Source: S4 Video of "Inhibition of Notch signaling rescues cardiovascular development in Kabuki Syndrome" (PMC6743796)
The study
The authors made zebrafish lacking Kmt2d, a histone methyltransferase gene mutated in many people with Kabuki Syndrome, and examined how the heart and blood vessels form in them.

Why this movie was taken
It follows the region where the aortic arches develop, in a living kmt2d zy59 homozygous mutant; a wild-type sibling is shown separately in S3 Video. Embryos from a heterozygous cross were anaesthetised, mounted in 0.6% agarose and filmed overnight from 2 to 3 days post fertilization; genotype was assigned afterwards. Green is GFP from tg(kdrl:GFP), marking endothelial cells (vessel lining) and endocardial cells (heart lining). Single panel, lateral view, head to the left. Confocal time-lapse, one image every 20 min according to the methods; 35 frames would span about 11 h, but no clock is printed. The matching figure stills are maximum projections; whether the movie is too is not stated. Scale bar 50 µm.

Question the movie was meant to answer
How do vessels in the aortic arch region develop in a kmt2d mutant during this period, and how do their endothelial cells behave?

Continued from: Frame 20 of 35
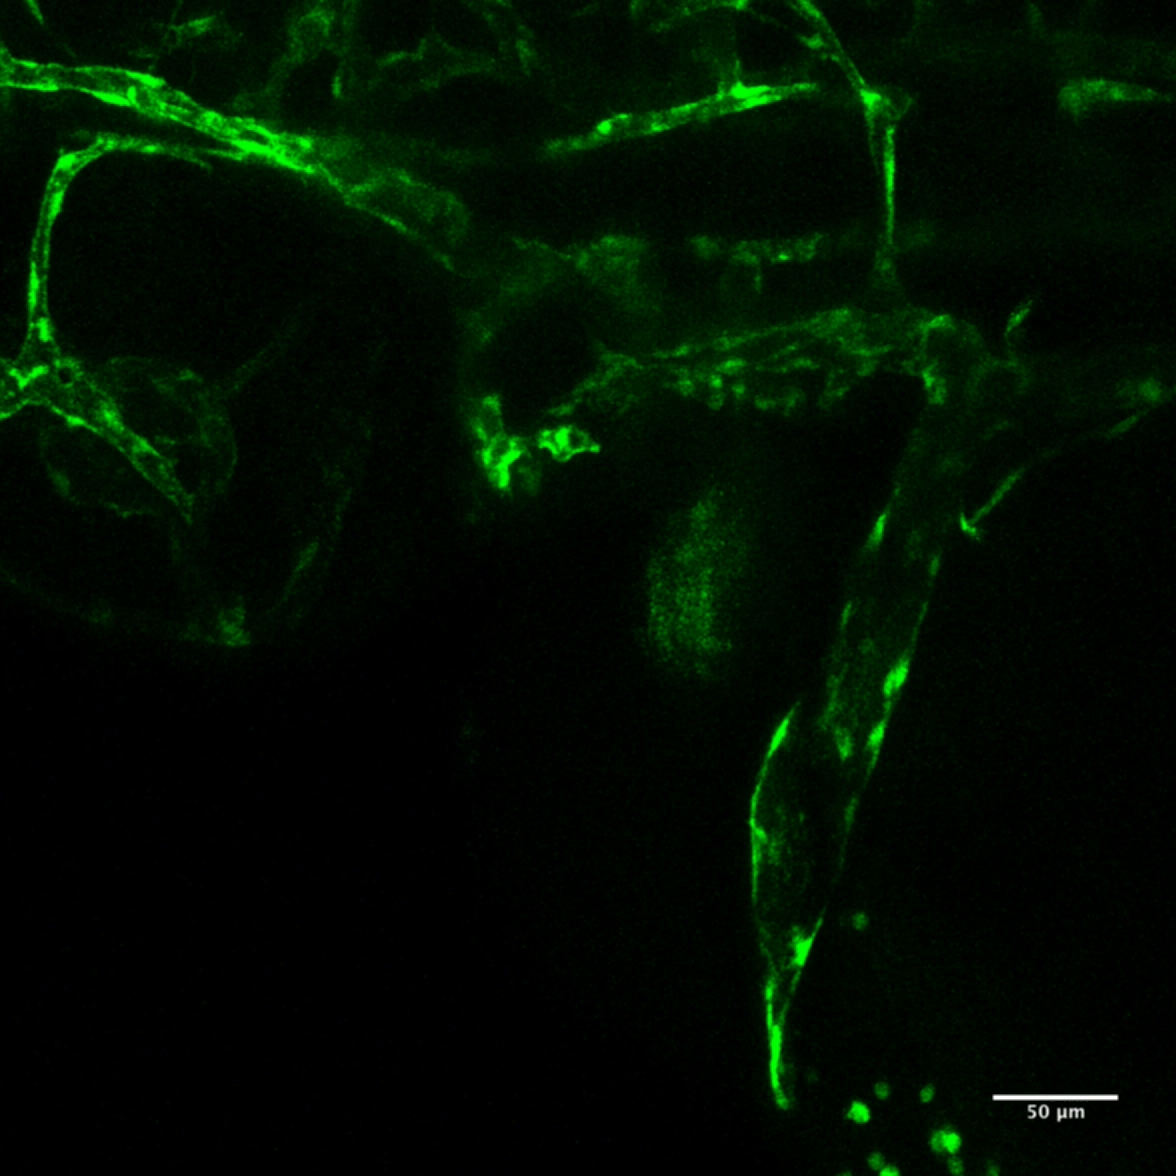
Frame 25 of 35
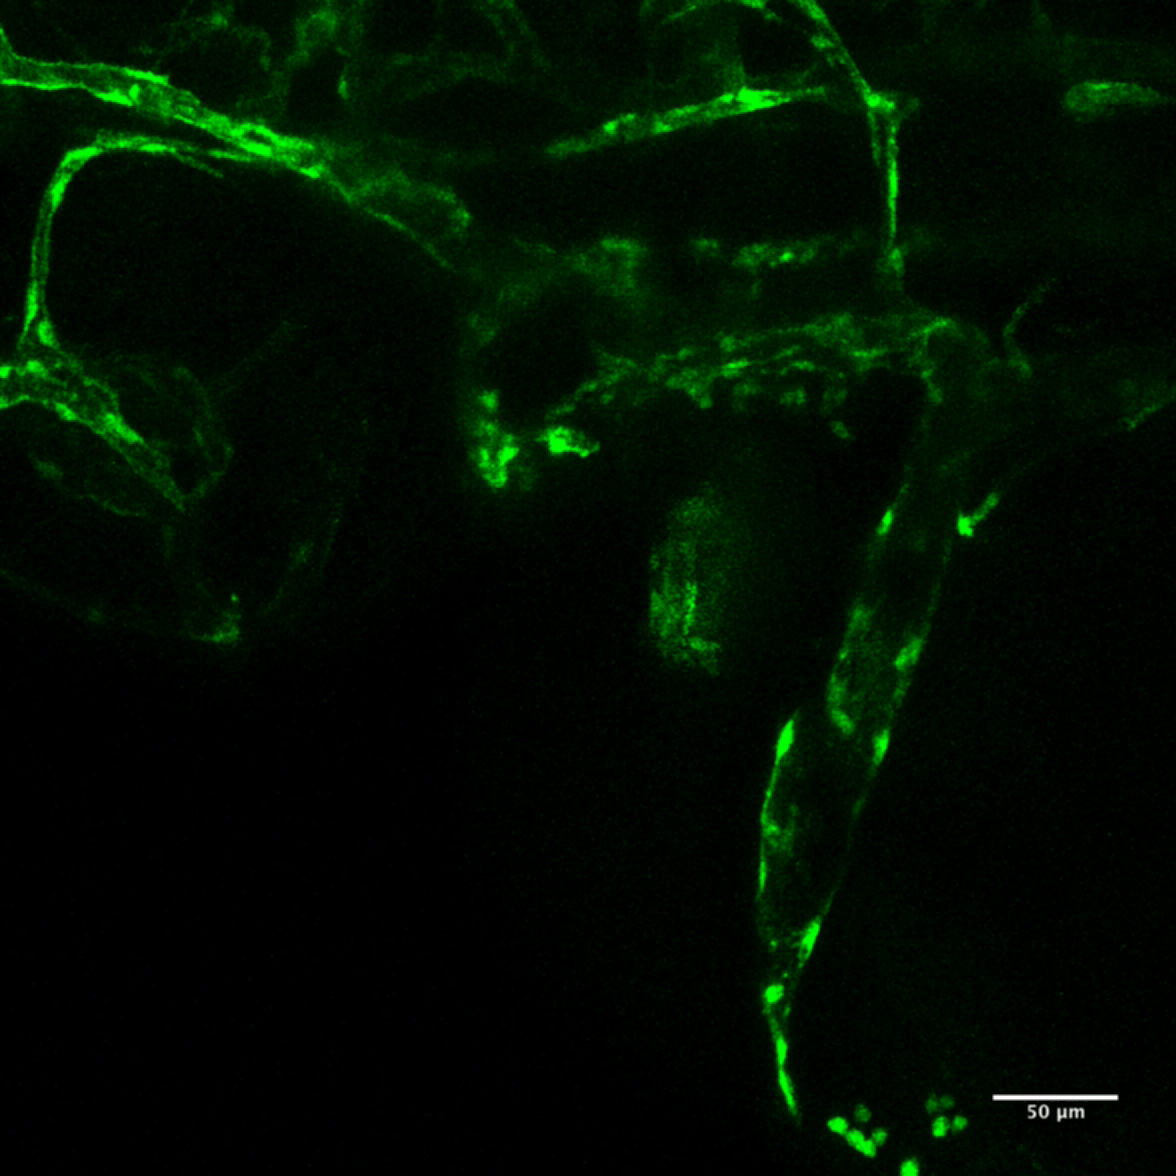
The narrowed end of the probable common cardinal vein stays closed while its lining cells change shape. Where the two walls meet, a compact, rounded cell takes the place of the spindle-shaped front-wall signal about 40 minutes in and remains there, with small specks between the walls above it. It may be an endothelial cell retracting, or a loose cell lodged at the junction; it does not visibly divide or break up. The wedge-shaped rear-wall cell lengthens along the wall again. Near the posterior branch, the forked cell keeps its front in place, where a compact body now sits, but draws in its trailing end, shrinking from roughly 33 to 23 µm, as a crawling cell does when its rear retracts. Beyond the tip, several rounded cells gather in a clump that holds its place for about an hour, so they are lodged or adherent rather than flowing.

In the arch cluster, the posterior cell's body fills in and loses its large dark centre, so that was not yet a stable lumen. Its rearward process persists as a thin-rimmed loop, and the cell stays about 25 µm long, so the process neither retracts nor grows into a sprout. After about eight hours the mutant's arch cells still reshape without visible elongation or connection to another vessel.

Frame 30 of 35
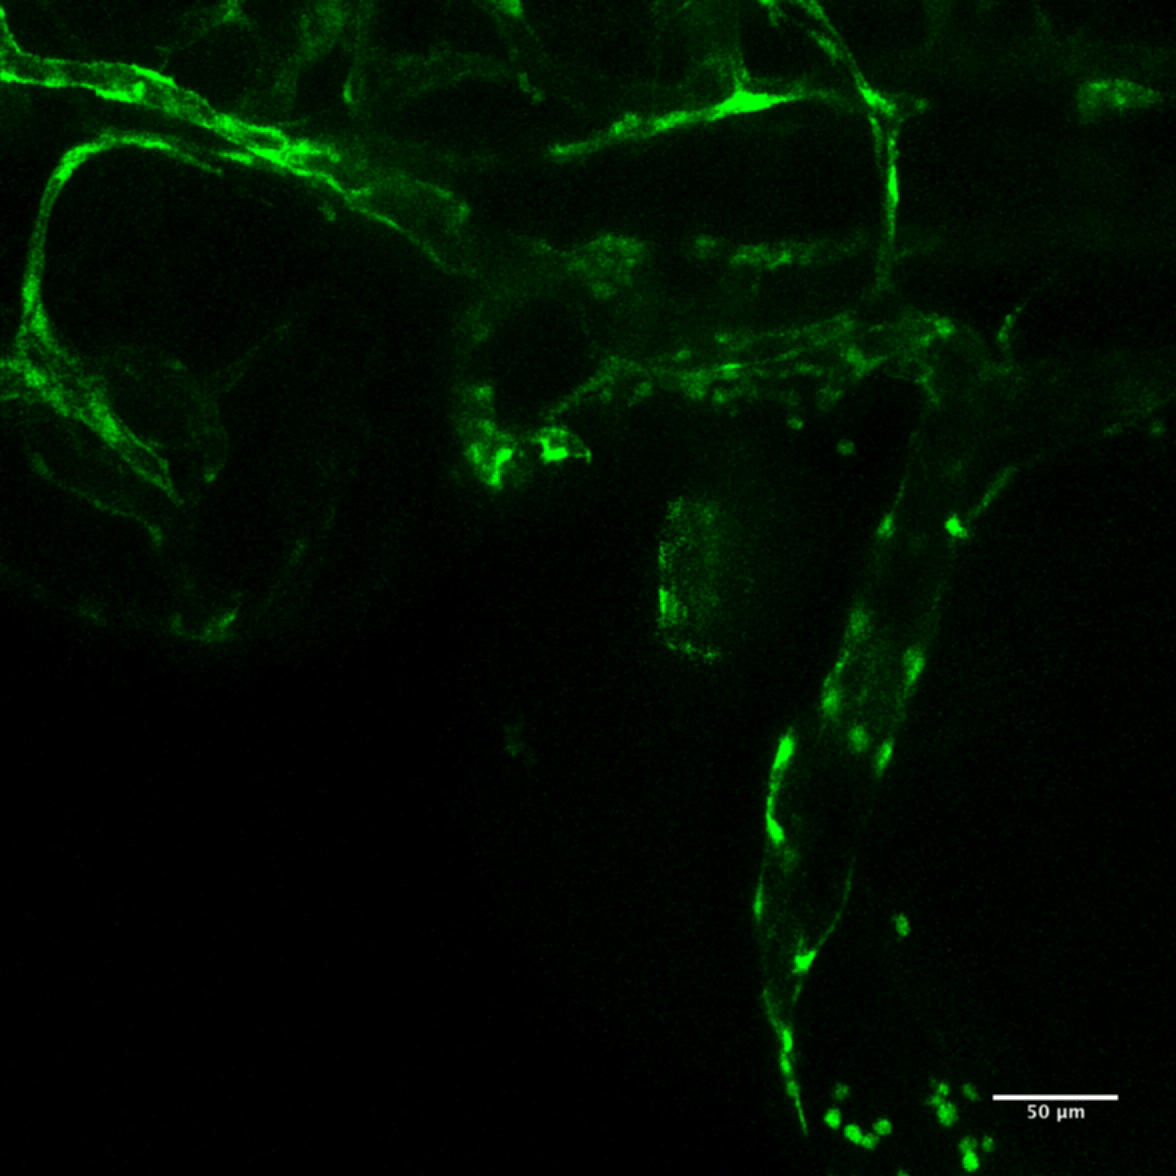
The mutant's endothelial cells keep rearranging the probable common cardinal vein, but its ventral closure is not simply spreading upward. The rear-wall cell rounds up about 40 minutes in, then settles roughly 10 µm closer to the tip and trails a long, thin process along the bowed wall, as a crawling cell would. The compact cell at the junction breaks into specks within about 20 minutes and fades within an hour. It may have fragmented, flattened or left focus, and the walls now meet slightly nearer the tip, so the narrowing is adjustable. Higher up, the curved body at the lower edge of the inward-stepped front wall becomes two; division or separation of overlapping cells could explain this.

The cell near the posterior branch stretches back to about 33 µm, then shows as a compact front body and a spindle behind it with a gap between. Its front hardly moves, so the earlier shortening was either reversible or two neighbouring cells overlapping, rather than rear retraction during migration.

In the arch cluster, the posterior cell regains a small dark centre about 40 minutes in and keeps a pointed process rearward, but it grows no longer than before and no vessel extends from it. That supports an unstable cavity or vacuole over progressive lumen formation, though focus could contribute.

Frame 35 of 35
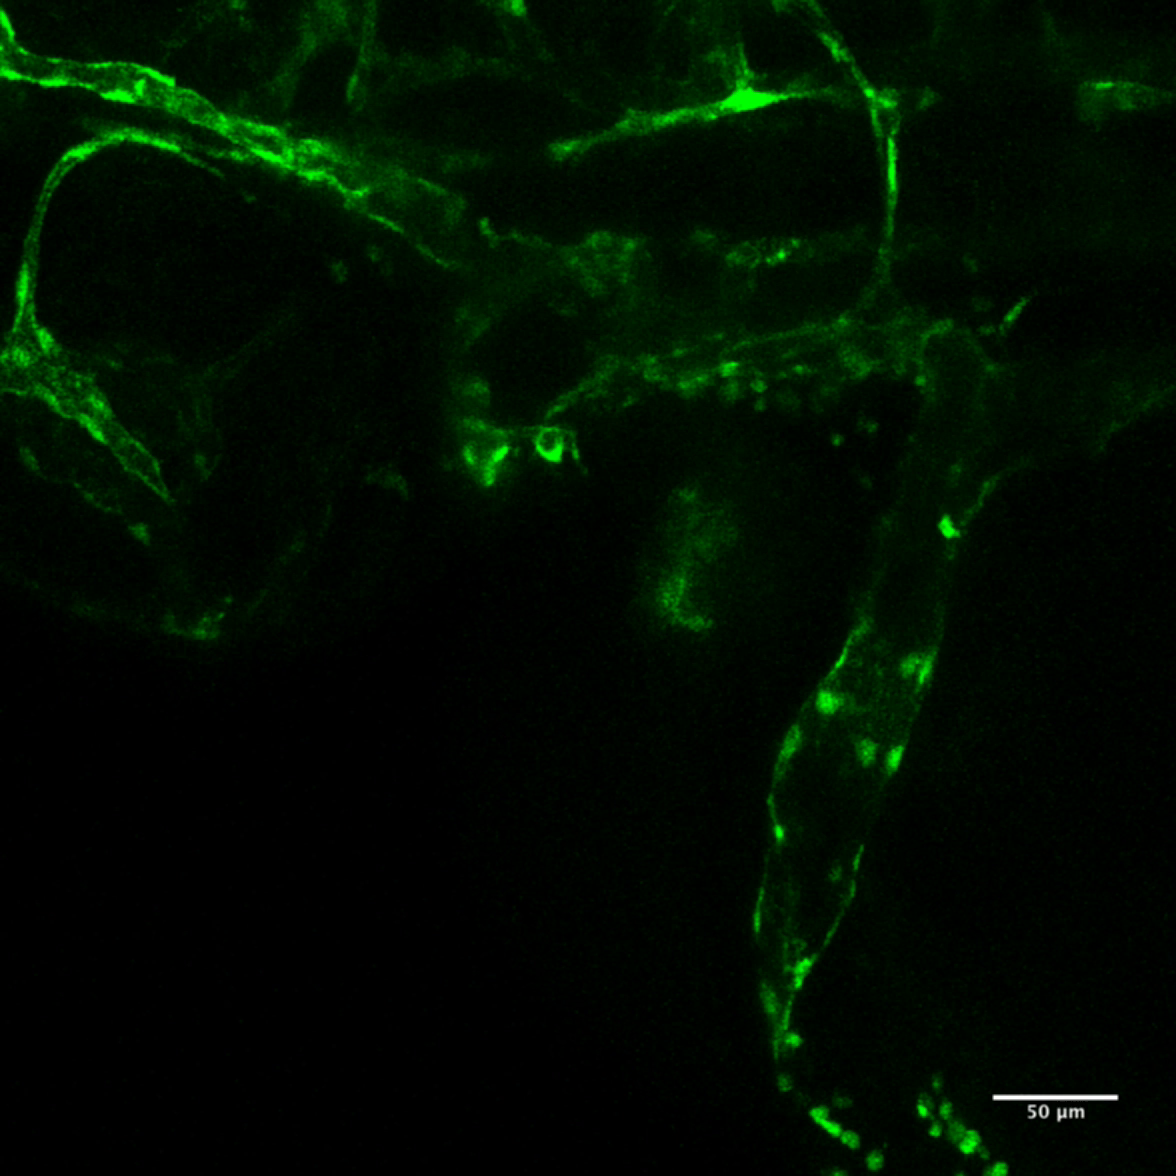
The mutant's probable common cardinal vein loses its narrowed ventral end. Within about 20 minutes the strand's thin tail breaks away and a compact endothelial body forms above it; this body then divides into smaller parts and dims, leaving the wall's tip roughly 25 to 30 µm farther dorsal. A small rounded body remains where the tail had been, in line with a row of rounded cells just beyond that barely move for the rest of the film. The lining has probably retracted or broken, and the row may be cells lodged along the vein's former or deeper course. The tail goes before the whole field shifts by about 5 µm, so that shift does not explain it, though the end may have left focus. Above it, the rear-wall cell keeps its long process, and the stepped front wall moves back outward toward an even line, so the whole channel is not collapsing. A small body between the walls is conspicuous for just one image, possibly blood or a loose cell.

In the arch cluster, the posterior cell draws in its rearward process to a thin thread and rounds up, with a dark centre in most images, making a cavity more plausible than focus flicker. The fine link to its neighbour, present in earlier images too, is still visible, so the two may be joined, but without an open passage. The strand from beneath the head vein ends just above this cell without clear contact. After about 11 hours, these motile arch cells have formed no visible continuous tube. That is compatible with impaired assembly, but one mutant cannot show that Kmt2d loss causes it.

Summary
Endothelial cells build arch arteries by clustering, sprouting, joining neighbours and opening lumens; Kmt2d, an H3K4 methyltransferase, probably supports the gene programmes behind these steps. In this mutant, much of the head circulation is already tubular at the start. The probable first arch ends in a small cluster of rounded, often ring-shaped cells, and the place of arches 3 to 6 beneath the head vein holds only patchy cells and a faint loop. The cluster changes shape for about 11 h without elongating into a vessel. Its curved upper limb dims to about half by 5 h, while the whole field loses only about 9%, then partly recovers before fading again; regression or focus could explain this. A thin strand from beneath the head vein comes to lie just above the cluster by about 5 h but makes no clear contact.

The probable common cardinal vein remodels more visibly. Its rear wall becomes nearly continuous by 2 h, and lining cells flatten, slide and extend by about 10 to 15 µm through 4.7 h. By about 6.3 h the ventral end narrows to a strand and the front wall higher up steps inward. The strand's tail breaks away near the end, leaving the tip roughly 25 to 30 µm farther dorsal. The upper channel stays open.

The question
The movie answers this partly. The mutant's arch endothelial cells persist and remain active, but the visible cluster forms no continuous tube. Dark centres are present from the first frame; the posterior cell's fills in and reopens repeatedly. That cell stays thinly linked to its neighbour. Its rearward process appears by frame 18, persists to about frame 30, then thins, without growing into a sprout. Cells elsewhere migrate and reshape, arguing against a general loss of motility.

In the wild-type sibling's film (S3 Video), a first arch with a wide lumen runs into a broad tube, probably the opercular artery, from the start. Four rounded arch buds hang beneath the head vein, ring-shaped lumens become clear in them, and bright endothelial strands link neighbouring buds by the end. The mutant reaches none of these stages in view, which fits stalled or slow arch assembly. Kmt2d loss is not shown to be the cause: there is one animal of each kind, uncertain depth, possible general delay, and no flow or junction marker.

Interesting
1. The arch cells carry dark centres about 5 to 8 µm wide that come and go. These may be vacuoles or isolated lumens that fail to join. Confidence is moderate that they are cavities, low on type. Membrane, nuclear and ZO-1 labels, plus dye injected into the circulation, would distinguish these.

2. Rounded kdrl:GFP-positive cells beyond the vein's tip fluctuate in number, about 7 at first, about a dozen by frame 5, fewer at frame 12 and about a dozen again at the end, so they do not steadily accumulate. What changes is their behaviour: early ones regroup between images, while late ones hold a row near the tip. They may be blood cells lodged in a failing channel, detached endothelial cells or macrophages. Photoconversion and gata1 or mpeg1 reporters would test this.

3. The vein's tip closes and withdraws while the upper channel stays open. The sibling's vein also narrows, from about 45 to 30 µm near the head and 66 to 40 µm lower down, but remains a tube to the edge of view. Narrowing may therefore be ordinary maturation, and only the closure unusual, perhaps pruning where flow is low. Confidence is moderate for closure, lower for withdrawal because of focus. Deeper z-stacks with tracked blood cells in mutants and siblings would test it.

